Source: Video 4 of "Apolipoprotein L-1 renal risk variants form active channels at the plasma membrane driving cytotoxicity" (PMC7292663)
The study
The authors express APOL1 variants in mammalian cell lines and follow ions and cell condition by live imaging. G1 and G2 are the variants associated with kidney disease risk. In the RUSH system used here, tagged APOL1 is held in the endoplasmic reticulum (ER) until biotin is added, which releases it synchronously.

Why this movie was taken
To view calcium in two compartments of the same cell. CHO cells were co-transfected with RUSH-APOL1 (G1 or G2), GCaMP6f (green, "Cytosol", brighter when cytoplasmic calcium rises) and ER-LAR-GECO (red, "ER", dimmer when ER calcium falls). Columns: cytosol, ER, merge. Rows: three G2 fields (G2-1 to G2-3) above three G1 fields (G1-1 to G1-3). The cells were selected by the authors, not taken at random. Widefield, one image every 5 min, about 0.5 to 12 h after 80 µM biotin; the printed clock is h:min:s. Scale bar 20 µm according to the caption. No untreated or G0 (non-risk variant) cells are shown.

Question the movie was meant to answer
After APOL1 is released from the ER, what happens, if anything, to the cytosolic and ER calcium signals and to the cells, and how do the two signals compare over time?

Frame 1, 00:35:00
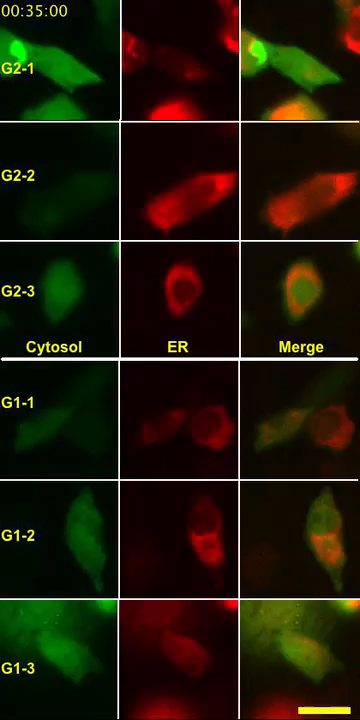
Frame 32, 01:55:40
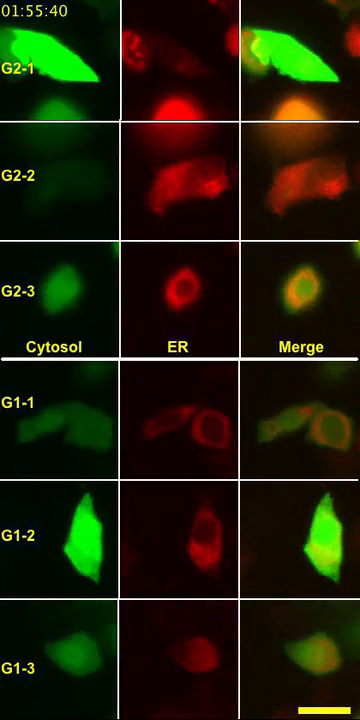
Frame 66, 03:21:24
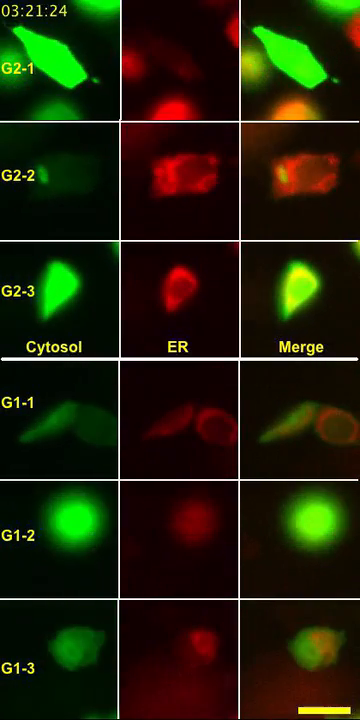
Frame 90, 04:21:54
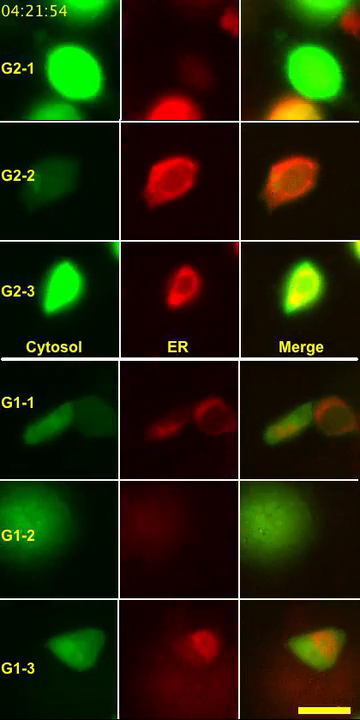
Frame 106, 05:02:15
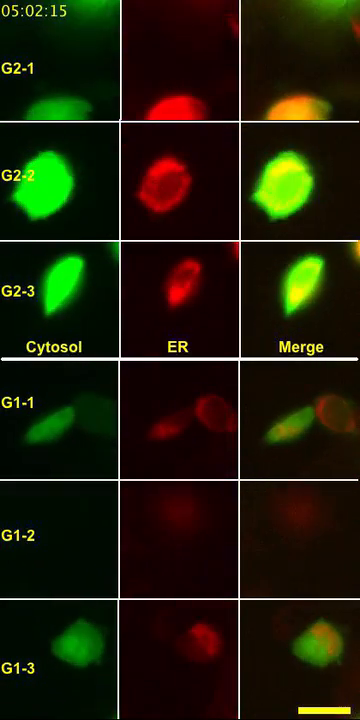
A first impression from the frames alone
The four later-responding cells compact or narrow before their steep calcium rise. Frames: G2-2 shortens from a long spread cell to a compact oval over more than three hours while its cell-body GCaMP6f stays dim. G2-3 compacts during only a slow creep, G1-1 narrows to a spindle, and G1-3 contracts before clipping. The notes treat contraction-first as peculiar to G1-3, but it may be shared. Knowledge: APOL1 can conduct monovalent cations, and potassium loss shrinks cells. Inference: an early potassium leak or loss of adhesion could precede calcium overload. Ordinary motility, crowding or phototoxicity could look the same in a 2D outline.

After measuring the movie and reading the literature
Some cells draw in before the calcium surge
Three of four selected cells making kidney-risk APOL1 shrink in outline before their steep calcium rise, but two of four measurable control cells making the harmless variant shrink similarly, so nothing here shows that APOL1 damage is the cause.

What the claim needs and lacks, first: cell volume, potassium, adhesion, and no-biotin and G0 cells imaged with the same two sensors. None exists in these movies. The available control test, outline area in Video 3, came out against specificity, on few cells.

The drawing-in is partly real. Three of the four named cells lose 20% or more of their outline before their steep calcium rise. G2-2 goes from long and spread to a compact oval, about 38% smaller by frame 79, but its GCaMP6f creeps up meanwhile. G2-3 is the best case: 31% by ER outline, 22% by GCaMP6f outline, with summed GCaMP6f up only 13%. G1-1 narrows as its calcium climbs, and early G1-3 cannot be measured. Early responder G1-2 also shrinks 28%, while its calcium signal doubles, so this is not a mark of late responders.

In Video 3, two of four trackable G0 cells with biotin shrink by 20% or more at both thresholds, within one to two hours; one later spreads again. None of seven cleanly tracked G1 or G2 cells loses 20% from its first frame before rising, nor do the two cells of Figure 6 video 1. So shrinkage is neither specific nor required in the cells counted.

Several results cut the other way. No no-biotin cell qualifies at both thresholds. One Video 3 G2 cell spreads and then falls about 20% from its peak before its rise. Only three of the seven had a pre-rise window near two hours, so late responders are scarcely tested. Both G0 cases are imperfect: one starts two-lobed and blurs, the other saturates. The controls were outlined in GCaMP6f, G2-2 and G2-3 mainly in the ER channel.

Summed ER signal is nearly constant in G2-2 and G2-3 while the mean brightens. That fits a taller, smaller footprint but does not exclude water loss. I favour ordinary retraction (60%), then calcium-linked contraction (20%); an early APOL1 effect remains possible (about 10%). All causes are inferred.

The source plots these six calcium traces without area and describes influx followed by swelling. Later APOL1 papers opened describe swelling too. Figure 4 supplement 1 and Figures 3 and 6 were not opened. Unselected cells with a volume marker, and G0 and no-biotin cells imaged identically, would settle it.

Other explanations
1. Calcium-linked contraction, about 20%. For: GCaMP sum climbs while G1-1, G1-2 and late G2-2 narrow; Fig 6 lower cell 622 to 516 px as sum goes 45k to 57k; G1-3 contracts with its step. Against: G2-3 loses 22-31% with only +13% GCaMP; several Video 3 cells do not contract during their early rise. Not tested with a blocker or calcium-free medium.
2. Early APOL1 effect (potassium loss or loss of adhesion), about 12%. For: APOL1 passes K+; G2-2 and G2-3 shrink slowly and early; no no-biotin cell qualifies at both thresholds; Video 3 G2_3 falls about 20% from its peak (2405 to 1917) before its rise. Against: 2 of 4 G0 cells also shrink; 0 of 9 G1/G2 cells in the other movies lose 20% from the first frame; published volume change is swelling. Fig 6 supp 3 shows no obvious hyperpolarising phase by eye. No K+, volume or adhesion measurement exists here.
3. Segmentation, focus or bleed-through, about 8% as the main cause. Accounts for early G1-3, part of G1-1 and the frame 61 outlier of G2-2, but not G2-2 or G2-3 as seen by eye.

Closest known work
Nearest opened: PMC7292663 (source): same cells and calcium traces; influx then swelling; outline before influx not reported in the parts read.
PMC10904047 (opened, passages): G1 Na+ import/K+ efflux and swelling in HEK cells, blocked by VX-147; opposite volume direction.
PMC10866943 (opened, passages): podocyte swelling 1.5-3.5 h after surface arrival; no early shrinkage in passages read.
PMC7723978 (search abstract only): apoptotic volume decrease, not APOL1.
PMC6401370 (search abstract only): G1/G2 disorganise podocyte actin.
What is left as new: only the description that 3 of 4 named cells reduce outline before the steep rise, not shown to be specific to risk variants.

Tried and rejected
Simple thresholding merged G1-1 with its neighbour and early G1-3 with haze; marker watershed fixed G1-1 only. Video 3 G2_4, G2_5R, G0_2 and nbG1b tracked poorly and are not counted. G2_4 is -32% at the 0.4 threshold but about -8 to -14% at 0.2, and by eye it spreads. The first outline of the Fig 6 lower cell (990 px) was a leak and frame 5 was used instead. Video 5 cells are too small to outline. My first version said Video 3 risk cells varied -8% to +16%; that was too narrow and is replaced by the counts here.

